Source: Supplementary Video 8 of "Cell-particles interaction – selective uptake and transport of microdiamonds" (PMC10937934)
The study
The authors add 1 µm fluorescent microdiamonds or 1 µm carboxylated polystyrene latex beads to cultured mouse embryonic fibroblasts (MEF 3T3), film the cells, and test whether the motor proteins myosin-II and myosin-X have a role in how cells deal with the particles.

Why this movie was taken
It belongs to the myosin-II inhibition experiments, in the version with latex beads. The cells were treated with blebbistatin, a myosin-II inhibitor (in the methods, 20 µM, with particles added 45 min later). Single panel: a greyscale transmitted-light image with a red overlay. Red is most likely the latex bead fluorescence, but no colour key is given for this movie; in the frames, red patches often sit slightly beside bright spots. The printed clock runs from 0 to 1190 min over 120 frames, about 10 min apart. How long after blebbistatin or bead addition the clock starts is not stated. Scale bar 10 µm.

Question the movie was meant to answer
With myosin-II inhibited, how do the cells behave over many hours, and how, if at all, do they interact with the latex beads around them?

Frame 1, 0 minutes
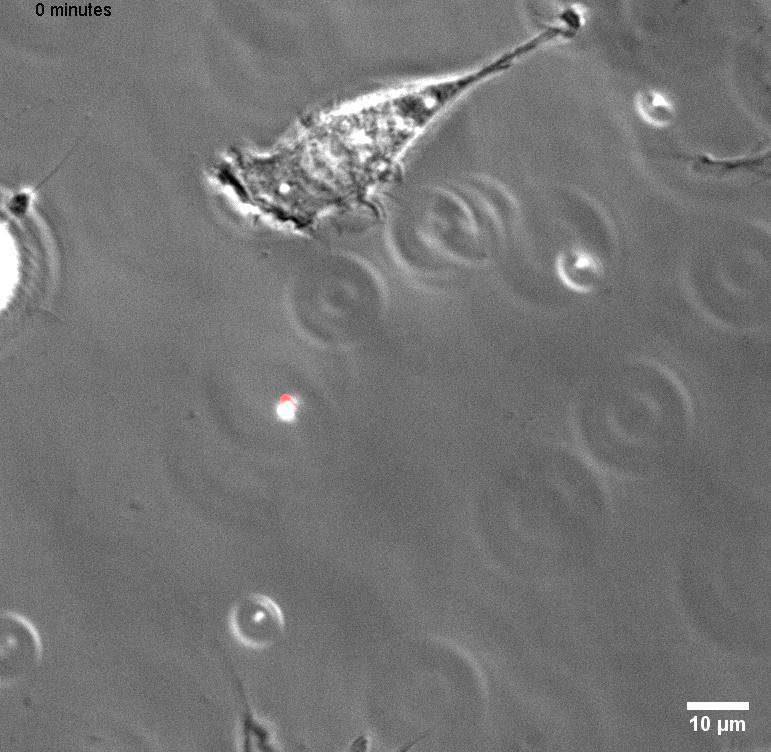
A mouse embryonic fibroblast crawls by pushing its front forward with actin polymerisation, gripping the substrate through adhesions, and pulling its rear in with myosin-II contractility. Fibroblasts also take up micrometre-sized particles: actin-rich protrusions touch and wrap them, and motors may help draw them in. Blebbistatin holds myosin-II in a weakly actin-bound state, so contraction fails while actin assembly can continue. The experiment asks whether such cells can still move, reach latex beads and capture them.

The main cell is already polarised, with a broad, ruffled edge at one end and, at the other, a thin tail of roughly 25 µm ending in a dense knob, probably still attached. A long tail fits poor rear retraction under blebbistatin, but migrating untreated fibroblasts also make tails, so one frame cannot decide. The strongly refractile body at the left margin is probably a rounded cell, and thin processes of other cells enter the field.

One bead, carrying the presumed latex fluorescence, lies in focus about 30 µm from the cell, untouched. The ringed objects are probably beads out of focus, still suspended above the cells. Bright granules inside the cell lack that signal, so they could be vesicles; no uptake is evident yet.

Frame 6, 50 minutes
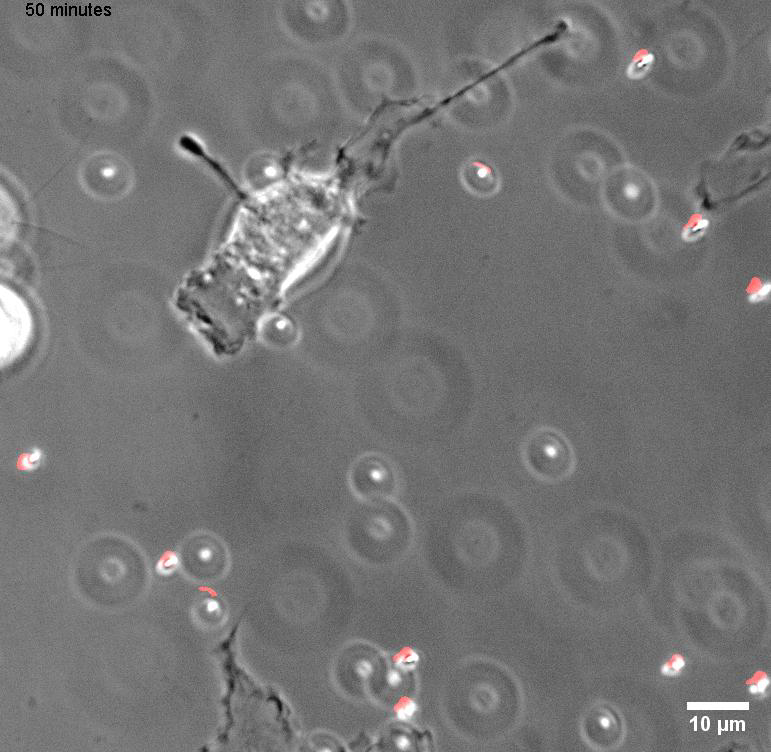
The fibroblast has turned rather than stopped: it builds a new front about 20 µm from its former lower edge, so actin-driven protrusion continues, but its old attachments do not let go. The original tail tip stays anchored while the body moves away, stretching the tail to roughly 40 µm. A corner of the former front, fixed from about 20–30 minutes, is drawn into a second, 13 µm stalk with a dense end. This strengthens the case for failed rear retraction under blebbistatin, although without an untreated cell it remains an inference. The concave edges between anchors suggest some tension persists, from the membrane or residual contractility. By 50 minutes a thin, ruffled sheet also spreads along the tail's base, probably because weak contractility no longer confines protrusion to one front.

Many more beads are visible, but they change position between frames, so most are free. Beads lie beside the cell, including at its new front, yet the out-of-focus ones may float above it; none is clearly captured.

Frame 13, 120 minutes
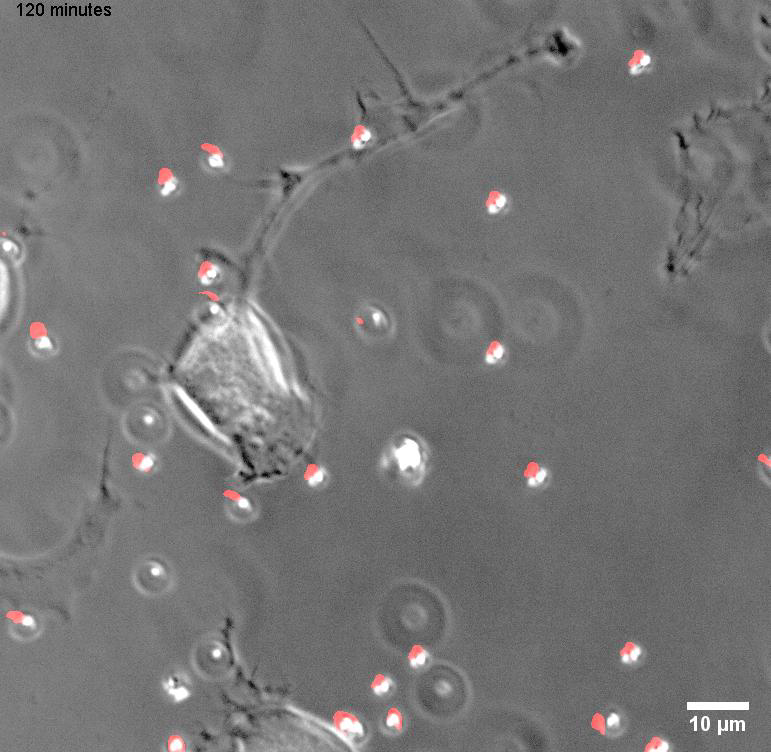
The fibroblast keeps crawling but barely recovers its main tail: the body moves about 20 µm onward while the tail tip stays put, so the tail lengthens from roughly 40 to nearly 70 µm. Protrusion, probably actin-driven, also escapes the front. By 80 minutes a ruffled sheet spreads from the rear, opposite the front, then withdraws by 110. By 120 the tail bends at a spiky node, probably a new anchor, and carries side branches. In other work, blebbistatin-treated fibroblasts form similar branched tails, because weak contractility neither retracts the rear nor confines protrusion. I overstated the failure, though: the second stalk is no longer distinct by 80 minutes, so it was retracted or absorbed into the sheet.

A bead touches the front at 70 minutes but is gone by 80, suggesting contact without lasting grip. Beads recur at the cell's rear and one overlies the tail by 120, perhaps bound, but ten-minute gaps hide their identity and uptake remains undemonstrated.

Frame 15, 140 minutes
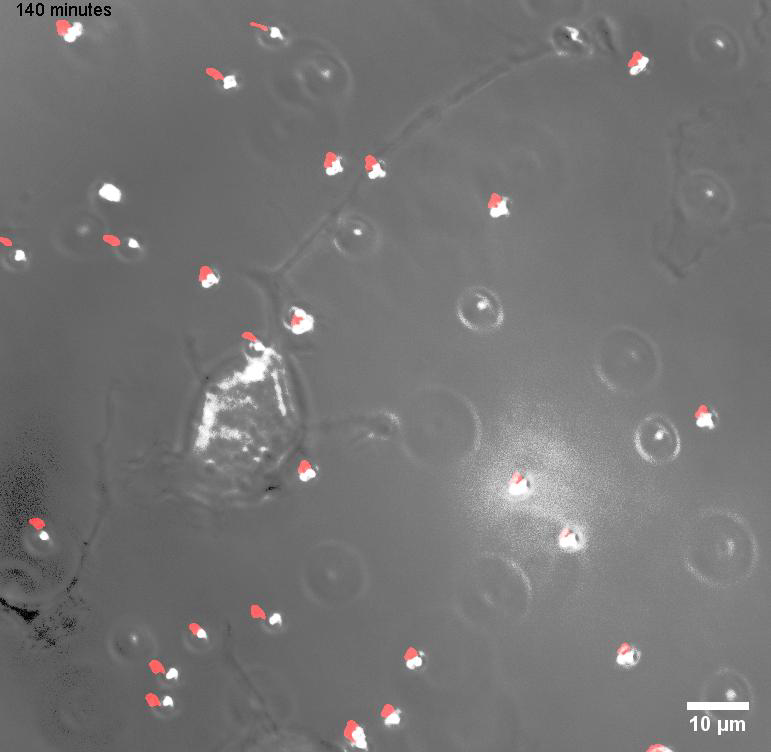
The fibroblast lets go of a lesser attachment but keeps its main one. The spiky node I called a probable anchor has left its old site by 130 minutes, and the tail there swings about 10 µm sideways into a straighter path. This suggests tension persists along the tail, elastic or from residual myosin-II activity. The distal tip still holds, and the tail stays near 70 µm. The body advances only about 4 µm at its front, while thin processes appear at its flanks by 140, one reaching roughly 12 µm. Actin-driven extension therefore probably continues, though changing focus affects which fine processes are visible.

More beads have now settled: several, some far from any cell, hold position over all 20 minutes, so they probably rest on the substrate. One that lay against the cell's rear stays put as the rear moves away, so contact there did not lead to uptake. Beads at the rear apex and along the displaced tail may have moved with the cell, making them candidates for surface binding.

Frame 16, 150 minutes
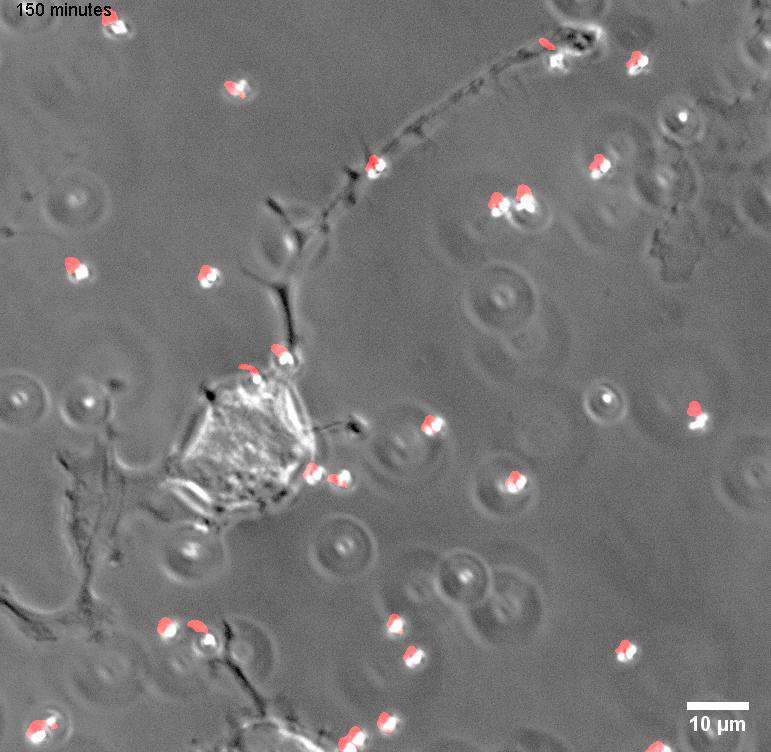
The fibroblast becomes more angular while its tail stays anchored. Its rear shifts about 3–4 µm toward the body, but the front gains little and the cell now has concave edges between several corners, as if held at separate attachments. Membrane tension or residual contractility could produce this shape. The knobbed flank process appears a few micrometres shorter, so some retraction may continue under blebbistatin. Clearer focus probably reveals, rather than creates, many of the tail's short side branches and the neighbour's broad process. The neighbour seems to meet the main cell through a thin, curved bridge, although this cannot establish a stable junction.

A bead at the rear apex keeps its place against the cell as the apex moves, strengthening the case for surface binding. The tail bead barely moves and remains beside the stationary tail. Another bead lies at the tail's base, but its identity is uncertain; uptake is still not evident.

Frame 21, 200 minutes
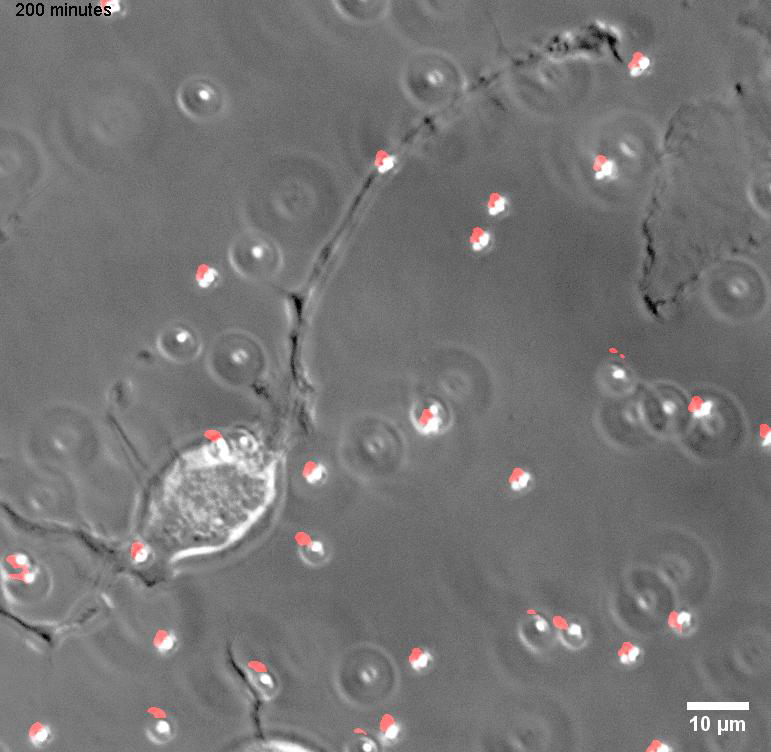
The fibroblast advances about 11 µm toward its neighbour without freeing its rear. The main fork holds and new tail is drawn out mostly between fork and body, taking it to roughly 90 µm. The tail tip is not wholly passive: it becomes ruffled and creeps 3–4 µm away from the body. Protrusion elsewhere is dynamic but unproductive: a sheet fans from the tail base by 170–180 minutes, narrows to a spike by 190 and is gone by 200, while a front ruffle at 190 also withdraws. The knobbed flank process has been lost by 160. The body ends compact and smooth-edged, probably thicker. Some retraction therefore works under blebbistatin, perhaps through membrane tension or residual myosin-II, yet the long tail persists. The neighbour's broad process becomes thin strands that now meet the main cell; which cell owns each strand is unclear.

A bead at the rear apex stays with the cell as it travels, fitting surface attachment or early uptake. Another that touched its flank stays on the substrate and is left behind, so contact alone does not guarantee capture. Internalisation remains unproven.

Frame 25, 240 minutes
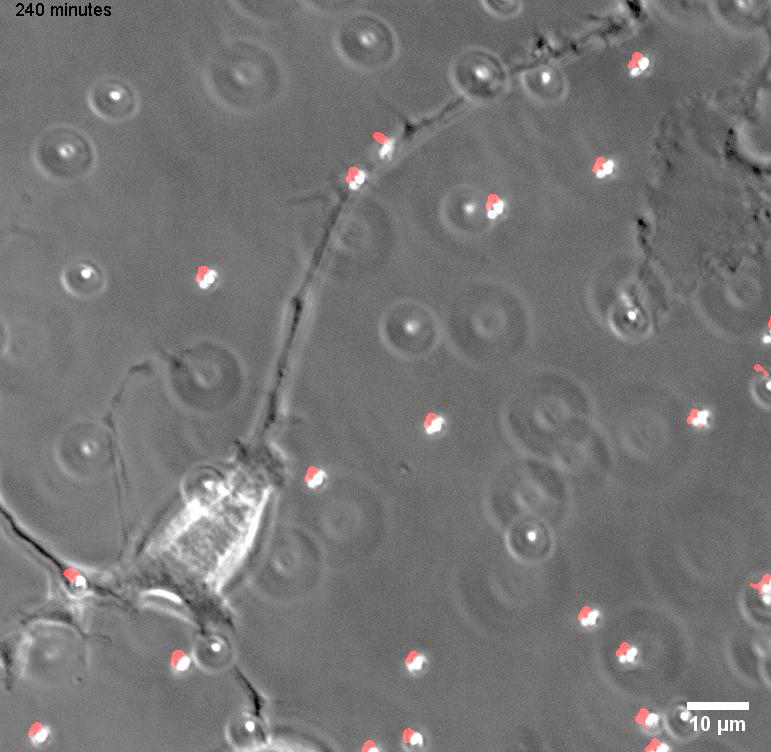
The fibroblast now extends in several directions at once instead of retracting. From 220 to 240 minutes the tail tip advances about 5 µm away from the body, faster than its earlier creep, bringing the tail close to 100 µm. The end that anchors the rear therefore also protrudes. A different flank process, left on the side facing the left neighbour after their contact, branches and adds roughly 10 µm at its tip. At the front, small ruffles at 230 become a sheet with two corners by 240, one joining the left neighbour and the other apparently meeting a process from the cell below. Actin assembly probably drives this growth, with weak contractility failing to favour one front. The tail's straightening at the old fork suggests tension persists.

A bead on the body travels roughly 8 µm with it between 200 and 240. Its ringed, defocused image suits attachment on the cell's upper surface, and defocus probably explains its lost fluorescence. Another bead beside the body remains uncaptured; uptake is still unproven.

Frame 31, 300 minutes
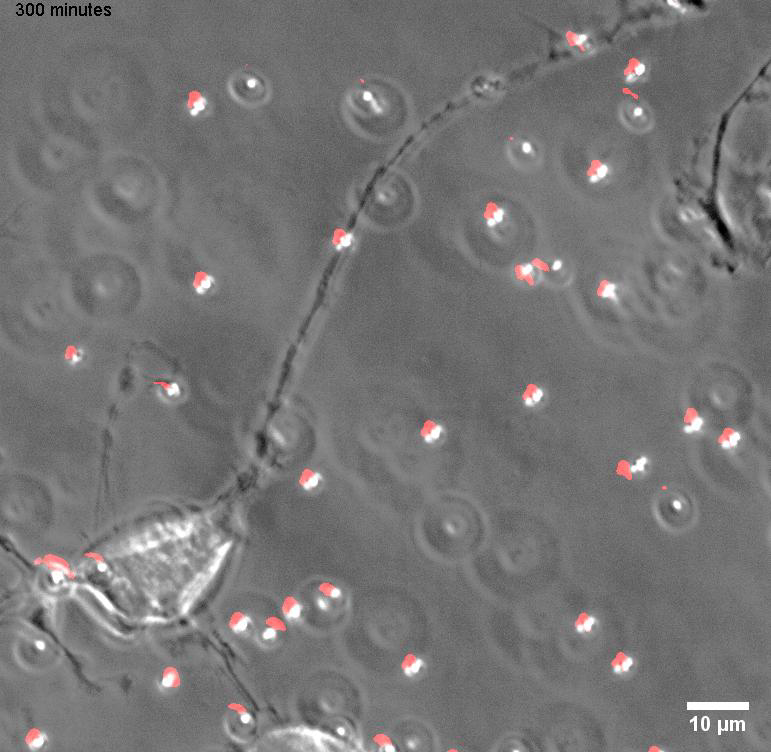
The fibroblast keeps elongating from both ends. Its body moves about 8 µm toward the left neighbour while the tail tip gains roughly 10 µm by 260–270 minutes and then holds, stretching the tail to about 110 µm. Sheets fail to last: the front corner reaching the lower cell narrows to a strand by 250 minutes, and the right neighbour's broad lamella collapses after 260 into a dark, branched process. Two cells now withdraw sheets but leave thin extensions, which fits weak contractility, although no untreated cell is shown.

Two apparent tail beads shift some 8–9 µm toward the body, one mostly after 270, while settled beads barely move, and the old side branches disappear. I had treated the tail shaft as stationary; it probably stretches or slides, carrying surface-bound beads, though active transport is possible. Another bead rides the body until 280. Beads recur at the junction with the left neighbour, but engulfment remains unproven.

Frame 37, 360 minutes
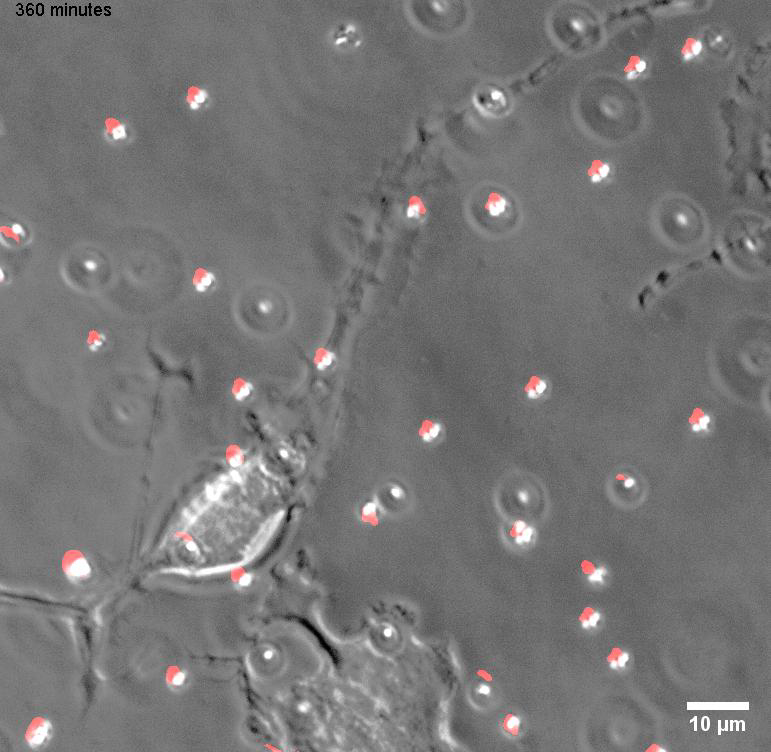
The fibroblast reverses: its former rear becomes the leading side, and the body moves roughly 13 µm back toward the tail, mostly after 330 minutes. A ruffled sheet appears at the tail base by 330, spreads again at 350, and by 360 flanks much of the tail shaft, probably through actin assembly. The distal tail still holds, while the old front tapers to a strand joining the left neighbour. Polarity can therefore switch under blebbistatin; contact with neighbours may contribute. The lower cell also enters and spreads a broad, ruffled lamella, showing protrusion elsewhere.

A probable tail bead moves nearly 20 µm toward the body, even as the body approaches it. Tail stretching, which I favoured earlier, therefore explains this poorly; rearward actin flow or another motor is more likely, if it is one bead. Another bead travels with the old front and now lies within the cell outline, a stronger uptake candidate, though it could sit on top. A bead touching the flank process is lost by 330.

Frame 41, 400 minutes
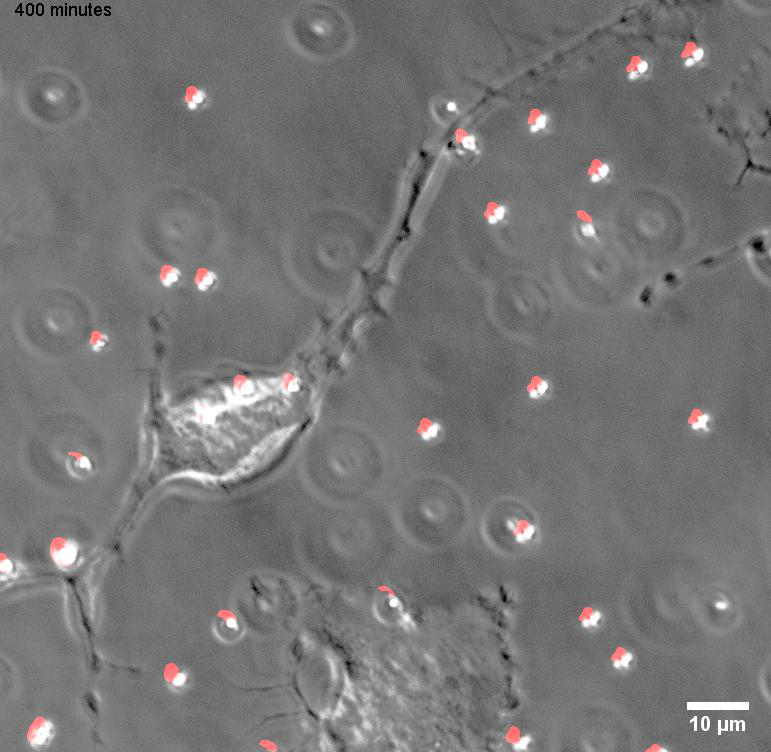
The reversal takes hold: the fibroblast body travels another 12 µm or so along its old tail, most quickly between 370 and 380 minutes. The tail shaft thickens, and a thin sheet, broad along its middle at 380, is concentrated near the fork by 390, probably an actin-driven protrusive wave travelling outward. The new rear again lags, with the strand to the left neighbour roughly doubling to 20 µm, yet a lower corner forms a spike by 390 and loses it by 400, so smaller attachments do release. The lower cell's lamella also spreads about 10 µm.

The tail bead moves proximally to reach the body's apex by 380, then rides back with the body, supporting surface binding followed by transport. Another bead, in place since 310 minutes, is met by the advancing cell edge at 390 and shifts only about 1 µm by 400, so whether the cell has gripped it cannot yet be told. My uptake candidate is distinct until 390; at 400 a fainter, defocused signal lies inside the outline, possibly the same bead. A similar bead outside the cell lies over 10 µm from its last position and need not be it.

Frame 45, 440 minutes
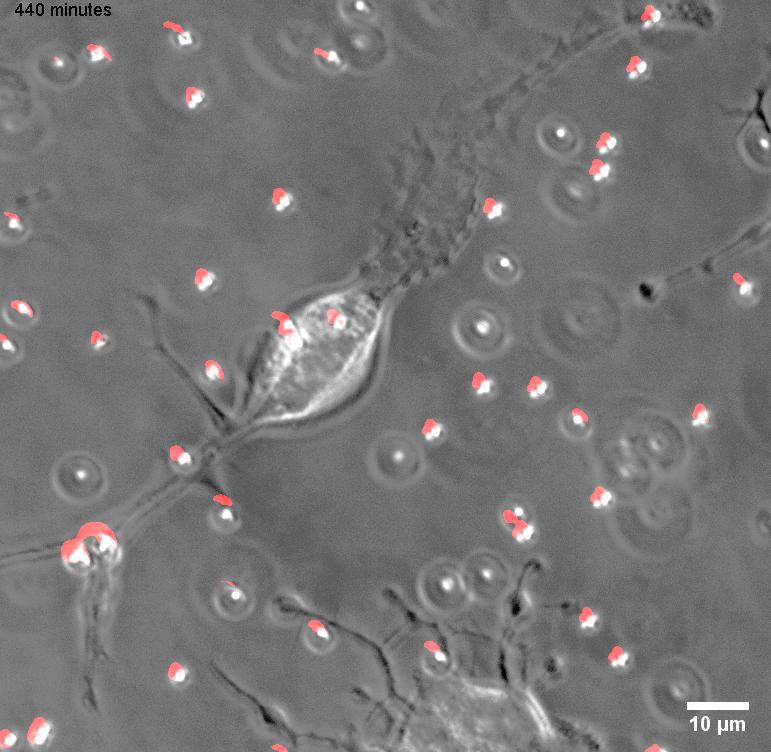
The fibroblast sustains its reversed polarity: the body travels another 17 µm or so toward the tail, speeding up after 420 minutes. The tail base fans into a ruffled sheet about 15 µm wide by 440, probably by actin assembly, so the former tail serves as the front. The new rear again yields poorly. Its strand to the left neighbour lengthens to about 30 µm, and the flank process roughly doubles to 25 µm while its tip barely moves, so it is mainly drawn out. A small lower spike lengthens, then shortens.

The lower cell's lamella collapses, leaving knobbed, branched processes.

The cell now captures a bead from the substrate. The one its edge met at 390, unmoved for some 80 minutes before that, lifts into motion and travels about 12 µm with the body by 440, alongside the former tail bead. Both fall about 5 µm behind the advancing body, fitting a grip on the cell surface with rearward flow, although internal movement is possible. Another bead apparently moves 11 µm along the left neighbour's process and clusters at the junction, partly because the junction itself shifts. A settled bead meets the new sheet without moving. Capture is clear; uptake remains unproven.

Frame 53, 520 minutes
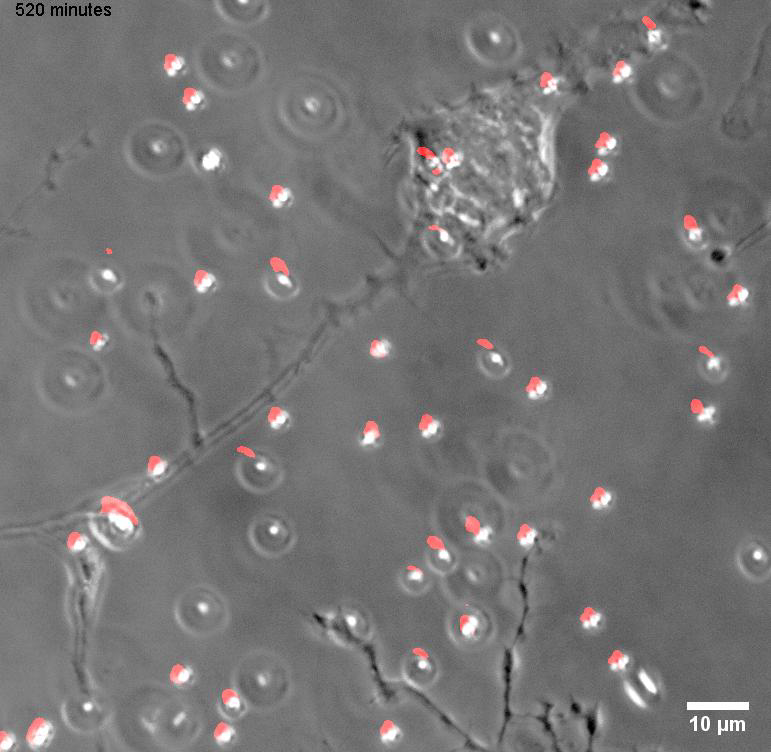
The fibroblast speeds up along its reversed path, and the body travels roughly 40 µm in 80 minutes while first following, then merging with, the sheet ahead of it. By 510 minutes the spindle-shaped body has become broad and angular, losing much of its bright edge, so it has probably flattened. The rear still fails to let go: its link to the left-hand junction stretches from about 27 to over 60 µm and becomes a spiky new tail, while the flank process stays behind as a side branch. Translocation therefore persists in the presence of the inhibitor, while rear detachment lags.

A tail bead moves about 20 µm toward the oncoming body, strengthening the case for rearward actin flow or another motor. Two body beads ride along and draw closer, fitting surface flow or internal transport. A bead settled beside the tail since at least 120 minutes vanishes from its place at 460 as the spreading sheet reaches it; capture and displacement are both possible. The lower cell's body leaves view, but one of its process tips reaches a settled bead and stays there without reeling it in. Uptake remains unproven.

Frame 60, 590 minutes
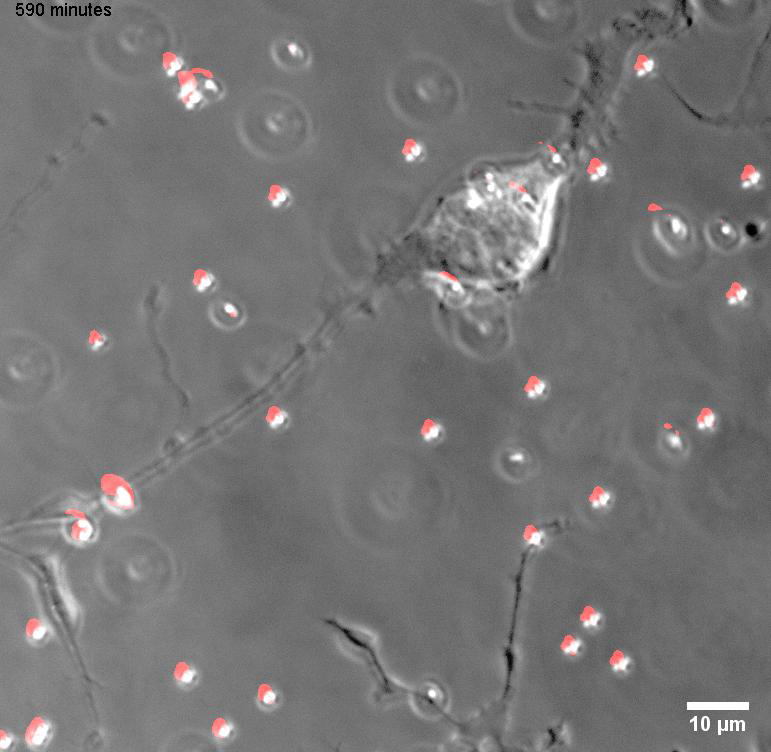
The fibroblast stalls and backs up: its body compacts from a broad, angular shape to a spindle by 560 minutes and lies about 8 µm back from its earlier position. The leading apex withdraws roughly 12 µm while the process ahead keeps its distal hold, so the former front sheet is drawn into a ragged neck that still makes fine spikes. At the opposite pole a ruffled sheet appears by 560 and again at 580, probably actin-driven, though the rear tail stays near 65 µm. Opposing anchors and competing protrusions, with weak contractility to favour one end, probably explain this tug-of-war. The withdrawal suggests elastic or residual contractile tension.

A bead at the front apex moves onto the body, apparently some 7 µm behind the apex by 590, again fitting rearward surface flow. A bead beside the neck, in place since 440, disappears at 590, while its neighbour a few micrometres away stays; capture and detachment are both possible. The lower cell's process tip still holds its bead without reeling it in. Uptake remains unproven.

